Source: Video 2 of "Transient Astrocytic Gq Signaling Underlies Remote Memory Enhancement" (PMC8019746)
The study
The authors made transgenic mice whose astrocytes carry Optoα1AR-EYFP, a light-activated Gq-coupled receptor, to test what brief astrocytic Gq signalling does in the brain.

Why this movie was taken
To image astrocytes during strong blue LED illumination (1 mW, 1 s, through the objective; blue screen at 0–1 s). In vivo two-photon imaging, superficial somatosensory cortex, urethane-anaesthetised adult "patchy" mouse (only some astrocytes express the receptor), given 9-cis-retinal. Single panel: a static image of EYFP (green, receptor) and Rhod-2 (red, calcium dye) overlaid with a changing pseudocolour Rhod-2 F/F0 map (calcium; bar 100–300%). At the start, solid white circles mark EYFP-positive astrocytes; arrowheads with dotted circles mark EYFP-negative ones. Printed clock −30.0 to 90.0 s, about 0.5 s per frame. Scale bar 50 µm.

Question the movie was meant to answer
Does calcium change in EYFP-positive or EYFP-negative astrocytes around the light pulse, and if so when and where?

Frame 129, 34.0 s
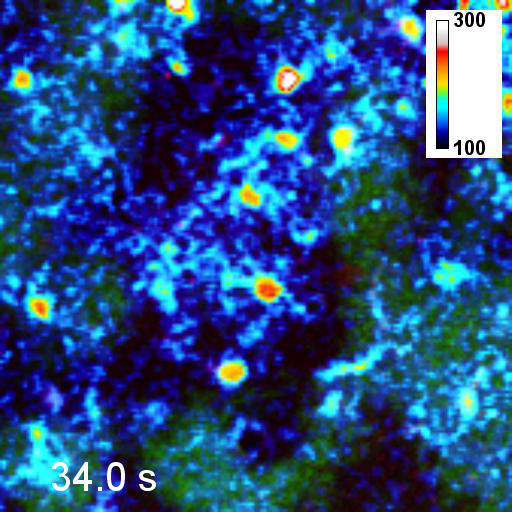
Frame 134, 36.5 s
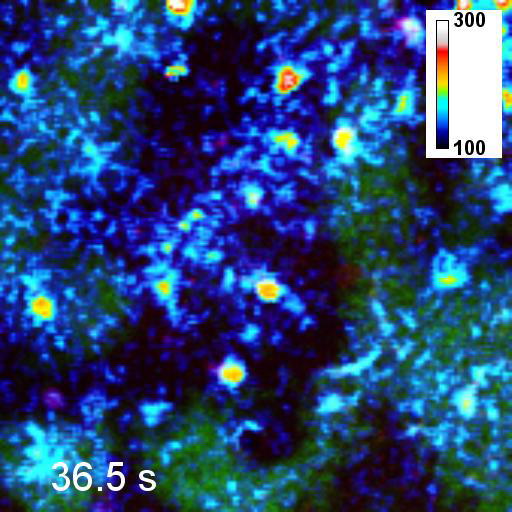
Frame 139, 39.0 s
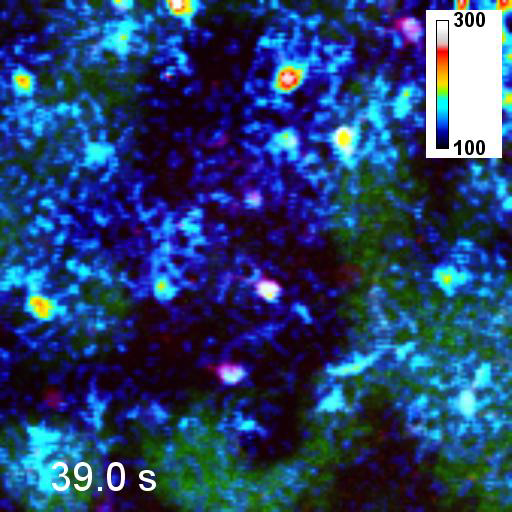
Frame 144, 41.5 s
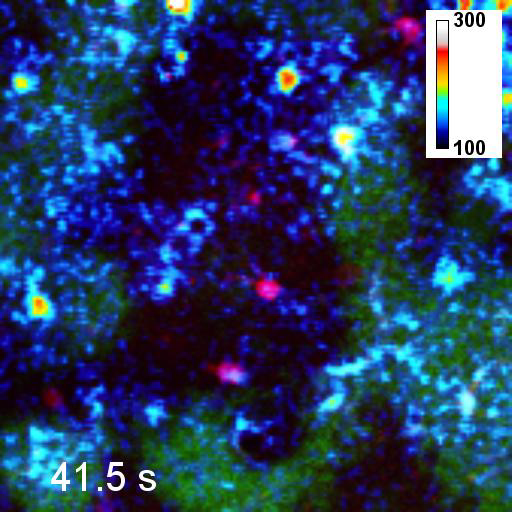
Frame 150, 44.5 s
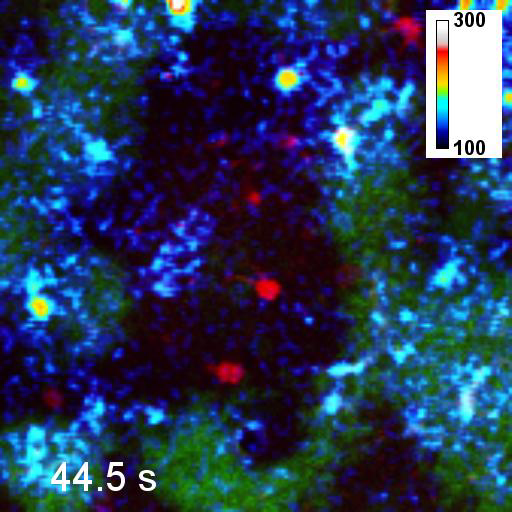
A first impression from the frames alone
Receptor-free somata recruited many seconds apart switch off almost together. Frames: onsets spread over roughly 10 s or more (small border soma about 11-14 s, lower soma climbing from 12 s, upper-central about 16 s, central still ramping at 18-25 s). All these somata are still raised at 35 s, fall together between about 36.5 and 42 s, and show only static dye or a trace by 44.5 s. The corner soma, over 100 µm from the central one by the scale bar, falls in the same window. If each cell ran its own fixed-length calcium transient, ends should be staggered like the onsets. Inference: a shared permissive signal (extracellular ATP, coupled IP3, or ongoing release by the directly activated cells) may hold the plateau and then drop below threshold everywhere, so onset is cell-specific but offset is network-wide. The lower-left soma (earlier) and upper soma (about 55 s) are exceptions. Ordinary alternatives are similar decay from different peaks, or a field-wide change in focus or brightness.

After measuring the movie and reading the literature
Late-activated astrocytes do not all switch off together
Five of eight receptor-free astrocyte spots finish their delayed calcium rise within about 4 seconds of each other, but the other three do not, so this one movie shows no network-wide switch-off, although how late a cell starts says little about when it ends.

Two limits come first. There is one strong-light trial, and the tests that would show a cause (blockers during the plateau, an ATP sensor, repeated trials) cannot be run here. Video 1 has too few responding receptor-free cells to serve as a repeat.

After strong blue light, receptor-bearing astrocytes respond first and receptor-free ones in the dark core join later. The first reader saw late cells fade together at 36-42 s and proposed that a shared signal drops everywhere.

I recovered approximate calcium traces by inverting the colour bar. For the five cells named, half-rise times span 7 s and half-fall times 4 s. The decline takes 10-15 s and is not a switch.

The wider claim fails: 5 of 8 receptor-free spots fall within 4 s, 3 do not. Across all eight, rises span 9 s and falls 15.5 s; in 19 red receptor-free spots, some perhaps processes, SD is 4.5 s for rise and 5.8 s for fall. The reader's refuting criterion, falls as widely spread as rises, is met once no cell is left out. The five are the tightest of 56 possible sets. Even for them the result depends on level: at the paper's 120% criterion, rises span 4.0 s and falls 3.5 s; at 70% of peak, 11.5 and 9.0 s.

The measurements also go against the simplest alternative, that every cell runs a fixed-length transient. Fall time is almost unrelated to rise time in the spots (slope 0.18 +/- 0.31, n = 19), and shuffling durations gives falls this tight in only 0.6% of cases at half-peak (8% for the eight). Those 19 spots are not all separate cells. Core tissue tiles sit in between, slope 0.53, or 0.44 far from receptor-bearing tissue. Late cells may therefore run shorter, which a fading stimulus-locked influence could produce, without ending together.

A focus or brightness step is unlikely, since receptor-positive tissue drifts smoothly and the upper soma stays high; the structural still cannot test it.

The paper plots negative cells' traces in Fig. 1G and reports session-averaged onset and decay. Fig. S9 links P2 receptors to recruitment and onset, Fig. S8 shows faint receptor in a negative patch, and S1 and S2 do not address the question. The nearest other paper opened describes ATP and gap-junction spread in culture.

Conclusion: no network-wide switch-off. What remains is a loose tie between start and end in one field, cause untested.

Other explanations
1) A stimulus-locked, declining influence (ATP, coupled IP3, ongoing release) that loosely limits late cells without ending them together, about 0.25. For: near-zero soma slope and shuffle test in 19 spots; PPADS supports purinergic recruitment. Against: fall SD 5-6 s; tile slope 0.44-0.55, between fixed end (0) and fixed duration (1); PPADS was tested on recruitment and onset only. 2) The reader's sharp network-wide drop below threshold, about 0.05: fails in 3 of 8 spots. 3) Faint receptor in 'negative' cells shaping their course, about 0.05: Fig. S8D shows weak GFP signal in a negative patch; does not predict a common end. 4) Focus or brightness change at 36-42 s, about 0.03: EYFP-positive neuropil drifts smoothly 131 to 121% over 30-45 s, upper soma holds above 240% to 41 s; no calcium-independent channel to test it, the structural image is a still. Decoding or overlapping-signal error may add to all timings.

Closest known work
Nearest is the source, PMC8019746 (opened passages): same experiment, delayed negative-cell responses with shorter decay; it does not compare onset and offset spread within a session. PMC5640625 (opened passages): cultured astrocyte waves needing gap junctions and ATP; same kind of secondary spread, different trigger, no such comparison in the passages read. PMC387267 (opened passages): spontaneous in vivo spikes about 25 s wide with limited zero-lag coordination. PMC10487464 (opened passages): Opto-Gq mice and blood flow; nothing on this. Searches in checks gave no direct match. Left as new: only the weak start-end relation, in one trial.

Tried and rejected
Whole-field decode returned nothing; replaced by region decode. Upper-right EYFP-positive soma decodes wrongly (baseline 183%) and was not used. Unfiltered tiles held outliers and were replaced by filtered, rank-based ones, including interior tiles. ROI radii 4, 6, 8 px agree. My earlier reading of nearly fixed, independent durations was dropped: it holds only for the five at 70% of peak and is rejected across 19 spots.

